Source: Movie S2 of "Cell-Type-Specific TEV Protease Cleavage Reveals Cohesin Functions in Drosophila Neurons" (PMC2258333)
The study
The authors made flies whose only Rad21, a subunit of the ring-shaped cohesin complex, carries cleavage sites for TEV protease. Expressing the protease cuts Rad21 and opens the ring, so they can ask what cohesin does in chosen cells and at chosen times.

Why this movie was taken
It shows dividing cells of a living embryo after Rad21 cleavage; a separate movie shows a control without the protease. Maternal Gal4 drives a UAS-TEV transgene inherited from the father, which is switched on in embryonic cycle 14, and cells are filmed around mitosis 14. DNA is marked with His2Av-mRFP1 (red) and kinetochores with EGFP-Cid (green). Single panel. Each frame is a maximum projection of five confocal sections 600 nm apart, one every 15 s; the printed clock runs from 0 to 795 s. The caption gives a 100x (NA 1.4) objective. No scale bar. In the control movie, occasional sideways jumps are stage movements made to follow the embryo; the same may apply here.

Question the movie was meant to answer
How do chromosomes and kinetochores behave over time in these cells when Rad21 has been cleaved?

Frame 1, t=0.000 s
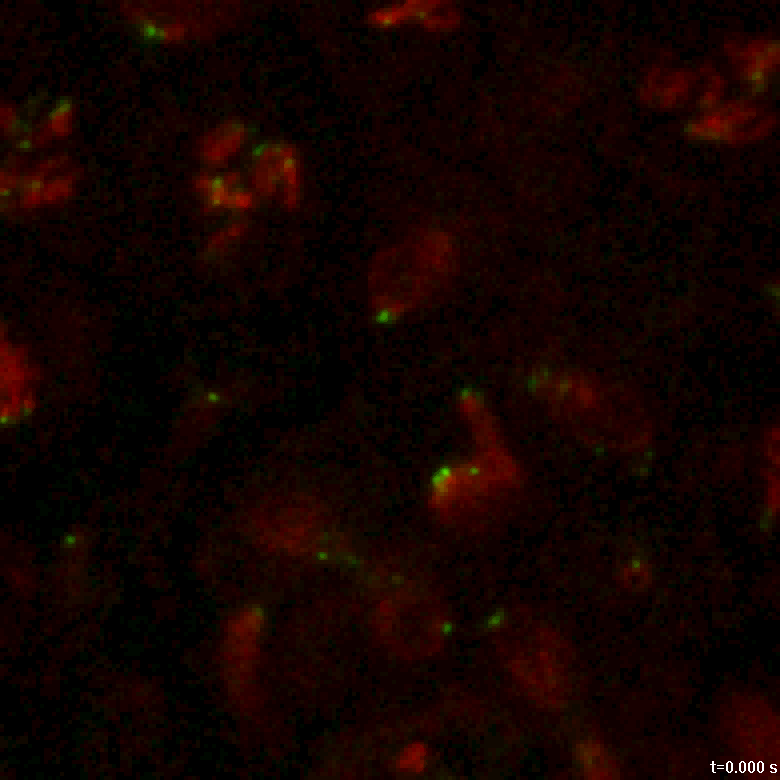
Cohesin rings, closed in part by Rad21, hold sister chromatids together from replication until anaphase. That linkage lets sister kinetochores attach to opposite spindle poles and resist the pull, so chromosomes can settle on a metaphase plate; normally separase cuts Rad21 only once the spindle checkpoint is satisfied. In this embryo TEV protease cuts Rad21 instead, so the test is whether chromosomes can still align, and how kinetochores move, when cohesion is lost before anaphase. His2Av reports the chromatin, and Cid, the centromeric histone, marks where each kinetochore sits.

The cells are not in step, as expected in cycle 14, when embryonic cells divide in local groups. Several cells along one side are in mitosis: their chromatin is condensed into separate bright clumps and short rods with many scattered Cid spots and no clear plate. That fits sisters already parted, but a still frame cannot exclude ordinary prometaphase or a tilted spindle. Other nuclei have diffuse, dim chromatin with Cid gathered at one edge, probably interphase nuclei with clustered centromeres. One central cell has a bent chromatin mass with Cid at the ends of its two arms; it could be a misshapen nucleus or chromatin left from a faulty division, and its later behaviour should help decide.

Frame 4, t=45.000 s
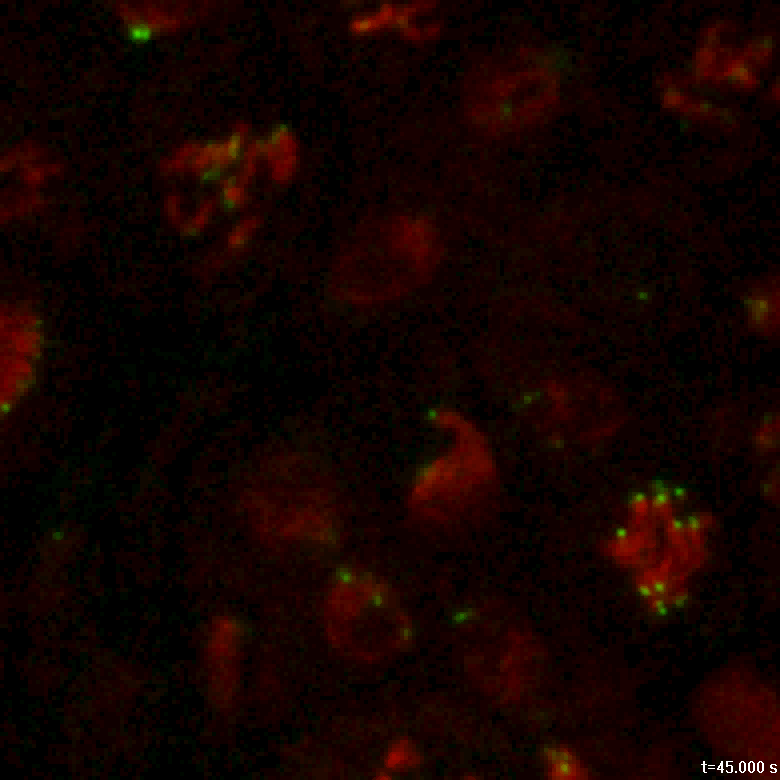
A cell beside the bent nucleus now shows its kinetochores in two opposed groups, the arrangement expected if sisters lacking cohesion are pulled straight to opposite spindle poles. Its chromosomes grew from a small patch to a full condensed mass within about 30 s, too fast for condensation, so the mitotic figure probably moved into the thin imaged slab. Cid spots were first a short row, then spread around and within the mass; by 45 s most sit at two opposite ends, with chromatin filling the space between, as if arms trail behind poleward-led centromeres. No compact plate preceded this in view, but ordinary anaphase or a rotating prometaphase figure is not yet excluded; whether the groups stay apart should tell.

The earlier scattered mitotic cell still forms no plate. One rod lay apart from its main mass at 15–30 s, and its chromatin keeps rearranging, suggesting chromosomes that move but do not hold alignment. The bent nucleus stays uncondensed.

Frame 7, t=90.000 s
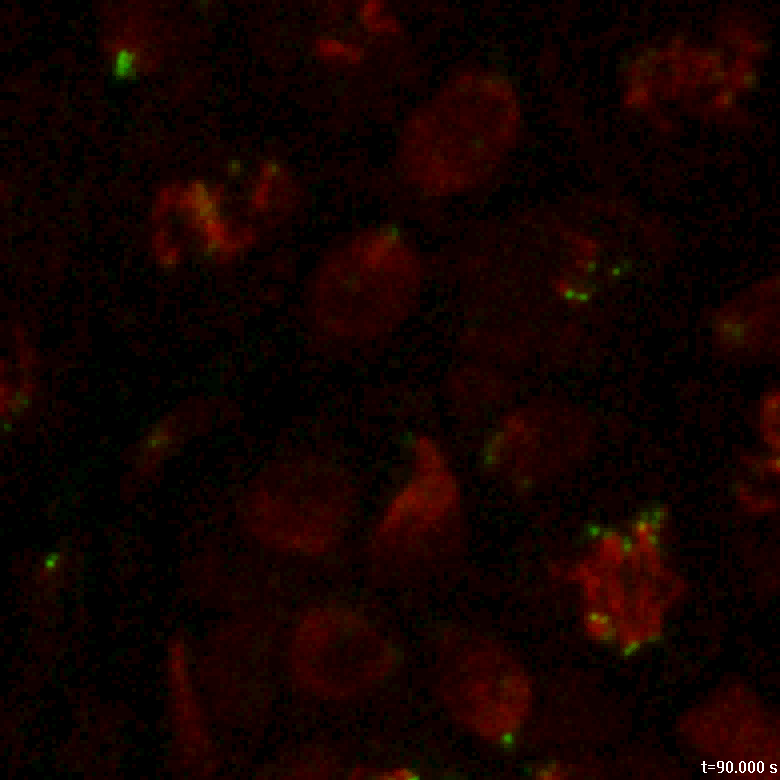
The cell with two opposed kinetochore groups is holding that arrangement, but its chromatin has not parted. Through 90 s Cid stays mainly at the two ends, the groups move only slightly further apart, and chromatin still fills the space between, with arms sticking out sideways. A simple rotating prometaphase figure now looks less likely. In a normal anaphase, 45 s would usually widen the gap between sister sets clearly, so single sisters held near opposite poles, with the checkpoint perhaps still delaying mitotic exit, fit better. Slow or early anaphase with long trailing arms remains possible.

A second mitotic cell is coming into the imaged slab: within a large, faintly labelled area, a few Cid spots and thin chromatin appear, scattered rather than aligned. The earlier scattered cell keeps rearranging, with chromatin apart from its main mass and still no plate. The bent nucleus relaxes into an uncondensed wedge, favouring a deformed interphase nucleus.

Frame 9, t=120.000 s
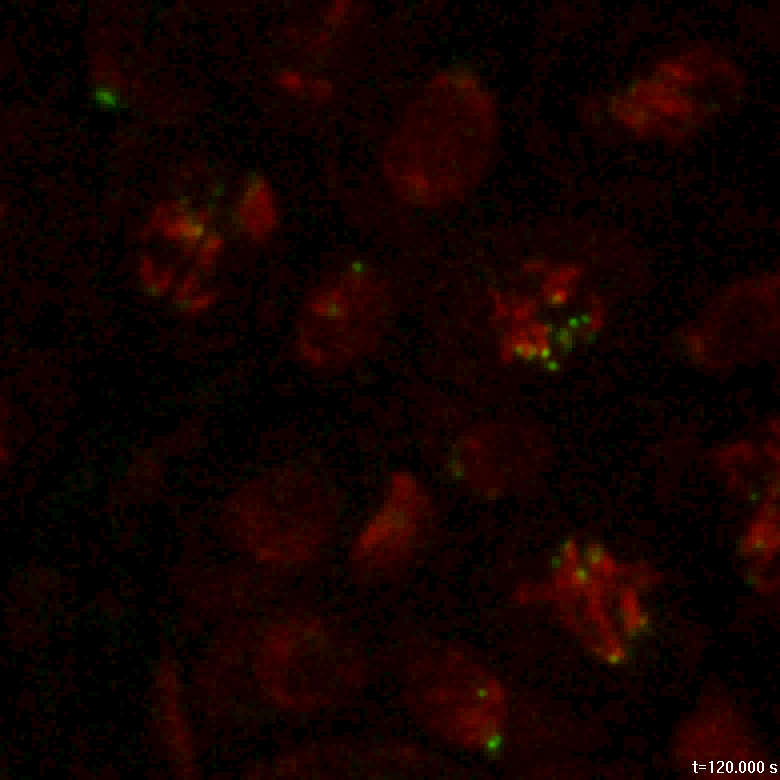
In the cell with opposed kinetochore groups, the chromosomes remain on the spindle without separating into two sets. Its chromatin still bridges the ends, now as streaks along the axis with arms projecting sideways. The polar grouping is looser than I described: at 105 s a pair of Cid spots lies well inside the mass, and by 120 s the upper spots have regrouped while fewer mark the lower end. Single sisters that cannot balance pulls from both poles could detach and reattach this way, though chromosomes moving through the thin slab would also reshuffle the spots. Either way, orderly anaphase looks less likely.

The second mitotic cell grows from a few spots to a broad, condensed mass, again too quickly for condensation alone. Most of its kinetochores crowd one side, with chromatin fanning behind, as if drawn toward one pole; its other kinetochores may lie out of view. The scattered cell still has no plate, and the clump beside it, perhaps a neighbour's chromatin, stays separate.

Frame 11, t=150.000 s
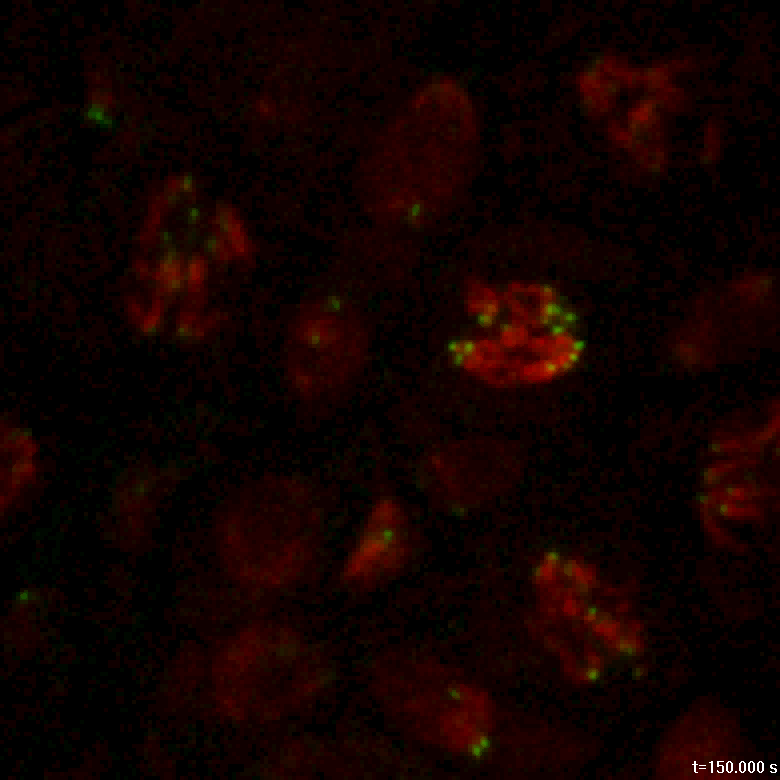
The second mitotic cell now shows kinetochores at both sides of its chromosomes, as expected if single sisters are pulled to opposite poles. At 120 s Cid crowded one side; by 135 s a small group appears on the opposite side, and by 150 s the two groups flank the mass, with chromatin stretched between them and no plate. The missing group probably came into the imaged slab, though movement across the spindle could add to it. Ordinary anaphase is not excluded, but the first cell shows a similar layout that has lasted over a minute without two clean sets parting. Its Cid spots dim at one end at 135 s, then mark both ends again, with one mid-spindle, so an individual kinetochore may be between poles.

At the field edge, another cell's chromosome arms fan out behind Cid-marked leading ends, consistent with poleward pulling. The clump beside the scattered cell now adjoins its chromatin, so it more likely belongs to that cell than to a neighbour.

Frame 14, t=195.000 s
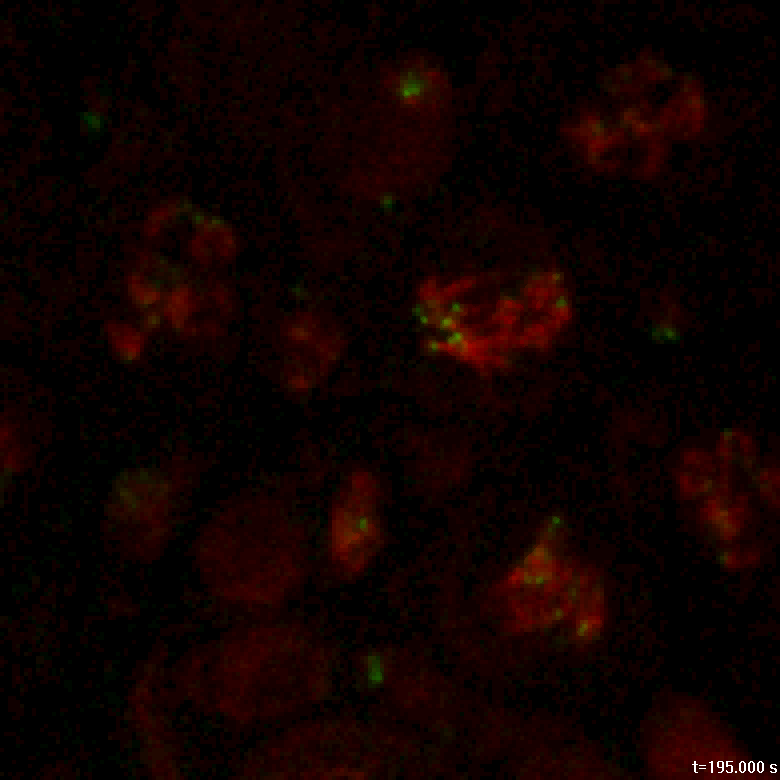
The second mitotic cell keeps its chromosomes moving between the spindle ends, without either a plate or a finished anaphase. At 165 s chromatin strands run along the axis between two Cid groups; at 180 s several kinetochores from one side lie well inside the mass; by 195 s most visible Cid crowds the opposite end, leaving only a few at the other. Single sisters may be losing one pole's attachment and being drawn toward the other. Interphase nuclei also gain and lose Cid spots here, so a shifting imaged slab could account for part of the imbalance.

The first cell's chromatin briefly forms two lobes at 165 s, which could pass for anaphase, but they are joined again by 180 s. By 195 s one Cid spot leads a tapered projection while others sit within the mass, so poleward pull remains uneven. The edge cell's fanned arms give way to a disordered cluster, again not separating cleanly.

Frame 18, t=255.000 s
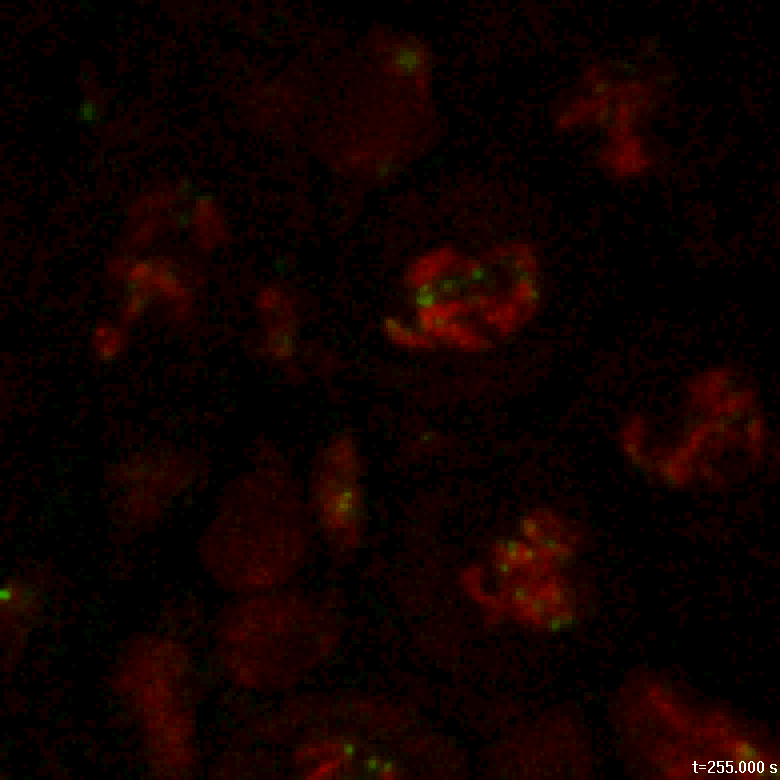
Kinetochores in the second mitotic cell are leaving the crowded spindle end and entering the midzone, as expected if single sisters keep losing and regaining attachments to the poles. At 210 s most Cid still sits at that end. A pair lies near mid-spindle at 225 s, and by 255 s a row of spots runs through a chromatin-poor core, with arms wrapped around it. The core is probably spindle, with the arms pushed outward, but microtubules are unlabelled and some spots may have come from other depths. This cell has now shown condensed chromosomes for over two minutes without two sets parting, which fits a checkpoint-delayed exit.

In the first cell, the Cid-led projection shortens and is gone by 225–240 s, so that poleward excursion was not sustained; its kinetochores are now scattered through the mass. The edge cell's chromatin opens into curved strands without aligning. Another mitotic figure appears within 15 s inside a large, dimly labelled area, so it probably entered the imaged slab rather than condensing there.

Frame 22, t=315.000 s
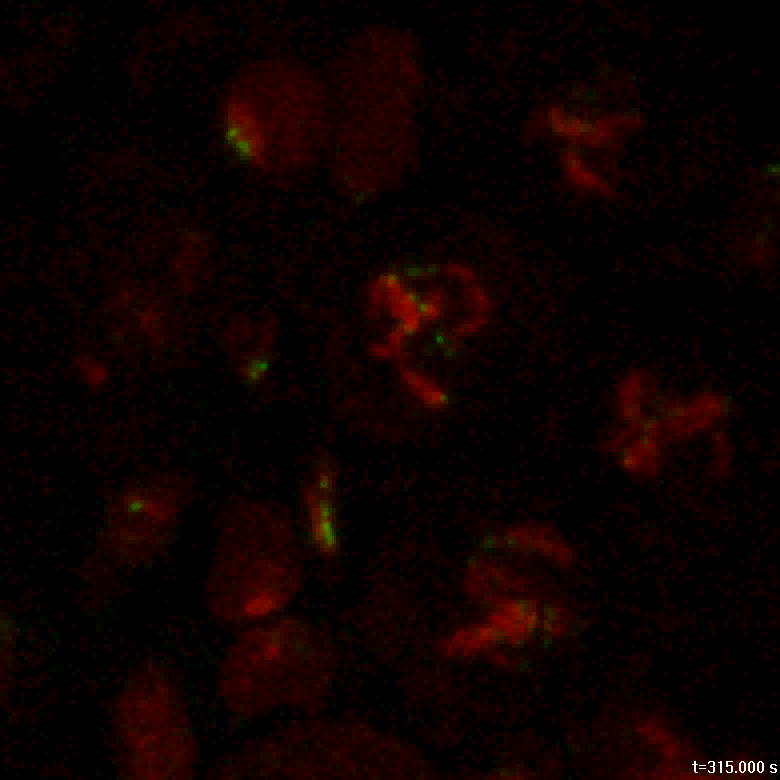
Both central mitotic cells are breaking into separately moving chromosome groups, as expected if cohesion no longer makes sister kinetochores act as pairs. In the first cell, a rod with Cid at one end stands apart from the main mass at 270–285 s, and a bright Cid spot lies in the gap between them. By 300–315 s curved arms occupy that side, still short of a clean second set. In the second cell, the kinetochore row breaks up as most chromatin gathers toward one side by 285–300 s. A rod then reaches away with Cid at its outer tip, still joined to the mass by a thin neck at 315 s, while other Cid spots remain mid-spindle. Terminal Cid suggests its kinetochore is leading and its arms trailing, probably on a single chromatid, though sister number cannot be resolved.

These partings are unequal and piecemeal, unlike an anaphase that moves two whole sets together. The edge cell goes from a ring of strands to divergent arms, still without a plate. The early scattered cell fades from about 285 s and is nearly gone by 315 s, still plate-less; it has probably left the imaged slab, so its outcome is not recorded. An interphase nucleus also gains a Cid cluster, so focus shifts may hide some chromosomes. None of the mitotic cells still in view decondenses, consistent with continued checkpoint delay.

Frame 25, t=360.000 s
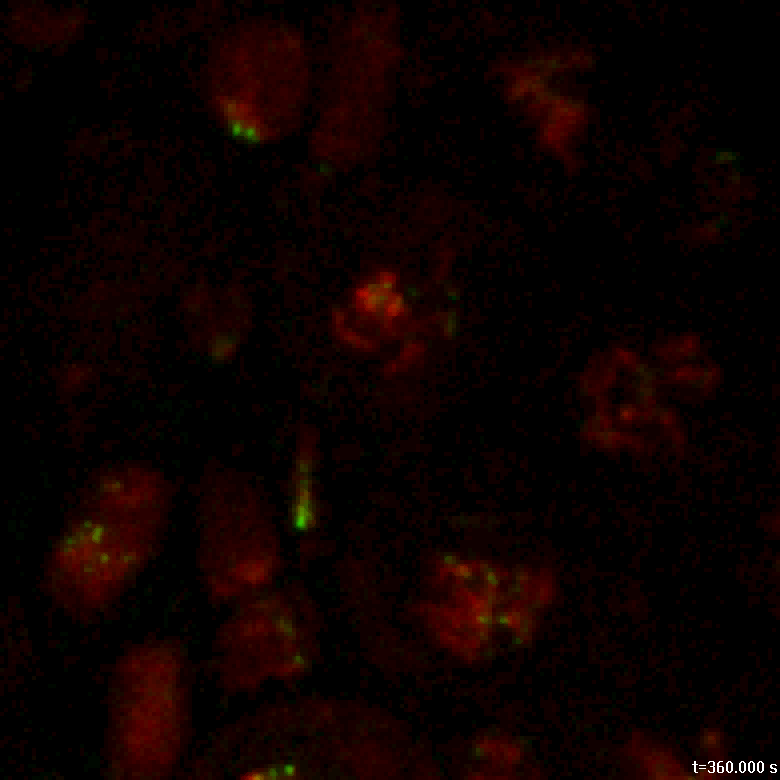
The chromosome groups that broke away in the previous interval do not go on to form daughter sets, so poleward excursions here are reversible. In the second mitotic cell, the Cid-tipped rod parts from the mass and lies free at 330 s. By 345 s a broader clump with several Cid spots has replaced it, and by 360 s curved chromatin again adjoins the main mass, with a few Cid spots off to one side, ahead of most chromatin.

The first cell reverses similarly: at 345 s several kinetochores lead out beyond its chromatin, but by 360 s most Cid spots are scattered within a compact mass. Single sisters probably lose and remake microtubule attachments, though passage through the imaged slab could hide some that stayed poleward. The edge cell passes from divergent arms back to a ring with a separate clump. All remain condensed, without a plate.

A nucleus on the opposite side now shows many dispersed Cid spots in brighter, patchy chromatin. It may be approaching mitosis, but a changed focal depth would look similar.

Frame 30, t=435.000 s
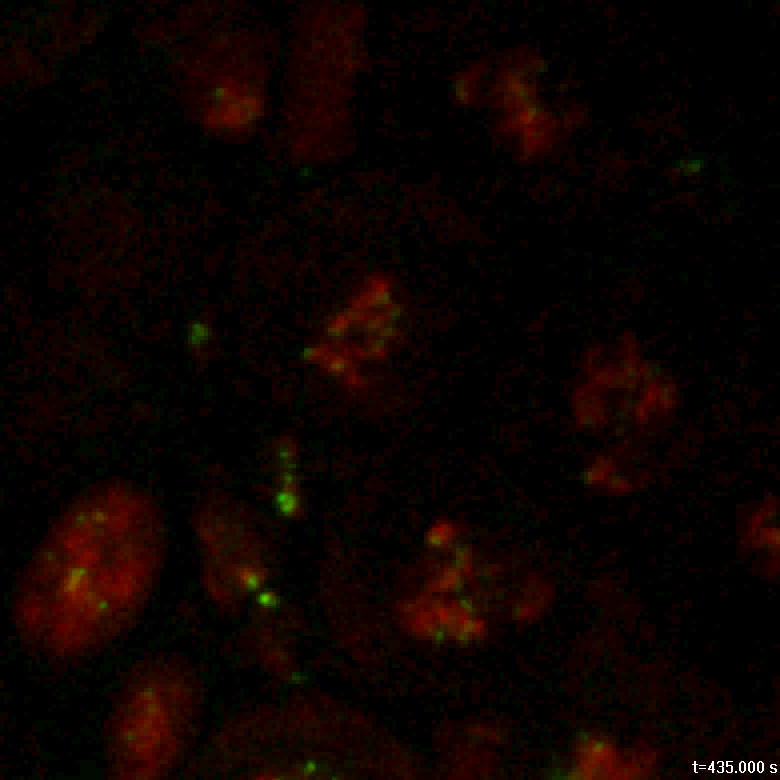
The mitotic cells remain locked in mitosis, shuffling chromosomes between spindle ends without segregating them. In the second cell, the Cid group that had led out to one side is down to a single spot at 375 s, and by 390 s kinetochores are spread throughout the mass. Chromatin then rings a hollow, probably spindle-filled centre at 405 s and tilts into an oblique mass by 435 s, with one Cid spot at its tip. Such reversal fits single sisters losing and remaking attachments, though tilting or focus could contribute.

The first cell polarises again: Cid lines one edge at 405 s, then a small Cid-tipped clump emerges on the opposite side by 420 s and persists. The edge cell likewise keeps a small clump apart from 405 s. These unequal groups are not daughter sets. The first cell has now been condensed in view for about six and a half minutes and the second for a little over five, so checkpoint delay remains the likeliest reason. Cid is recorded brighter across the whole field from 390 s, so faint kinetochores are easier to see from then on, not necessarily more numerous.

The nucleus with dispersed Cid looks larger and patchier but shows no distinct chromosomes, so mitotic entry is still unproven.

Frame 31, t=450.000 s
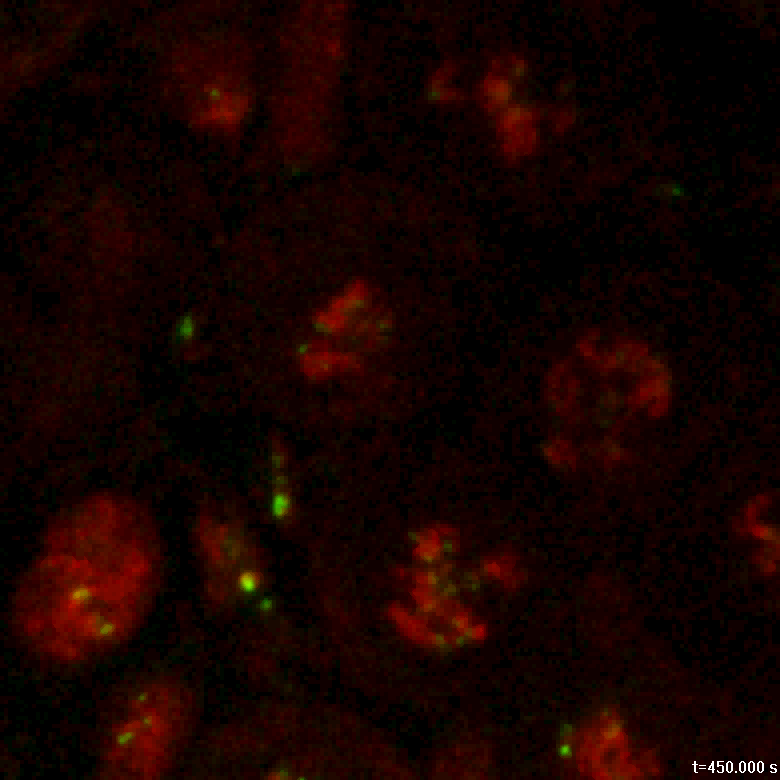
The spindle still brings chromosomes inward and outward without sorting them into daughter sets. In the first cell, the small Cid-tipped clump that had stood apart now adjoins the main chromatin, and several Cid spots lie mid-spindle with arms around them. That fits another reversible poleward trip, with single kinetochores probably between attachments, although a side clump remains separate.

The second cell's oblique mass opens into two chromatin bars. These are unlikely to be anaphase sets: much of their Cid lies along the gap or toward its two ends, rather than leading the bars' outer faces. More likely, arms flank a spindle running through the gap, as in this cell's earlier hollow arrangements. The neighbouring ring-shaped figure also looks wider around a chromatin-poor centre containing faint Cid, and its detached clump lies closer to the ring; chromatin is recorded brighter in every cell from this frame, so part of that widening may be dim arms becoming visible.

The large nucleus that looked close to mitosis now shows fewer, more grouped Cid spots and no condensed chromosomes, weakening that idea; its earlier dispersal may have reflected focal depth.

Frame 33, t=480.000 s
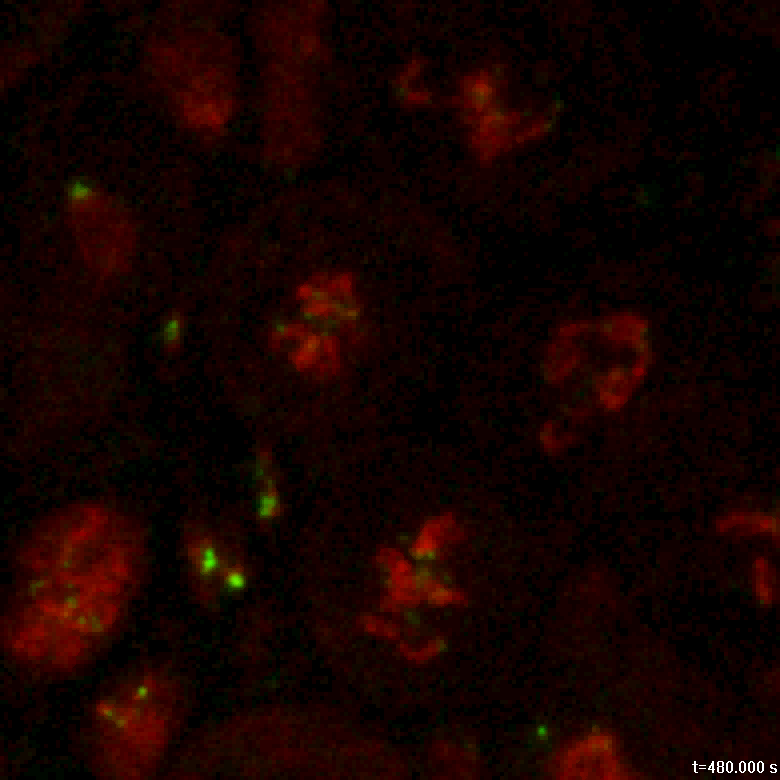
The spindle is still pulling individual chromosomes toward opposite ends while leaving most of the set behind, as expected if kinetochores act singly. The clearest case is another mitotic cell near the field edge, condensed since the start of the movie. On one side of its main mass a V-shaped chromosome lies apart with Cid near its outward-facing bend, and by 480 s a long arm stretches out on the other side with faint Cid at its tip. A bend led by the centromere is the shape of a two-armed chromosome dragged poleward, probably a single chromatid here.

The second cell's bars do not part. By 480 s they form a joined, two-lobed mass with Cid still between the lobes, supporting arms flanking a spindle over anaphase. In the first cell, the side clump merges or leaves view, while a curved rod with Cid at one end separates on another side. The ring figure stays ring-like without aligning, and chromosomes remain condensed.

The large nucleus again shows dispersed Cid, so that pattern probably varies with depth.

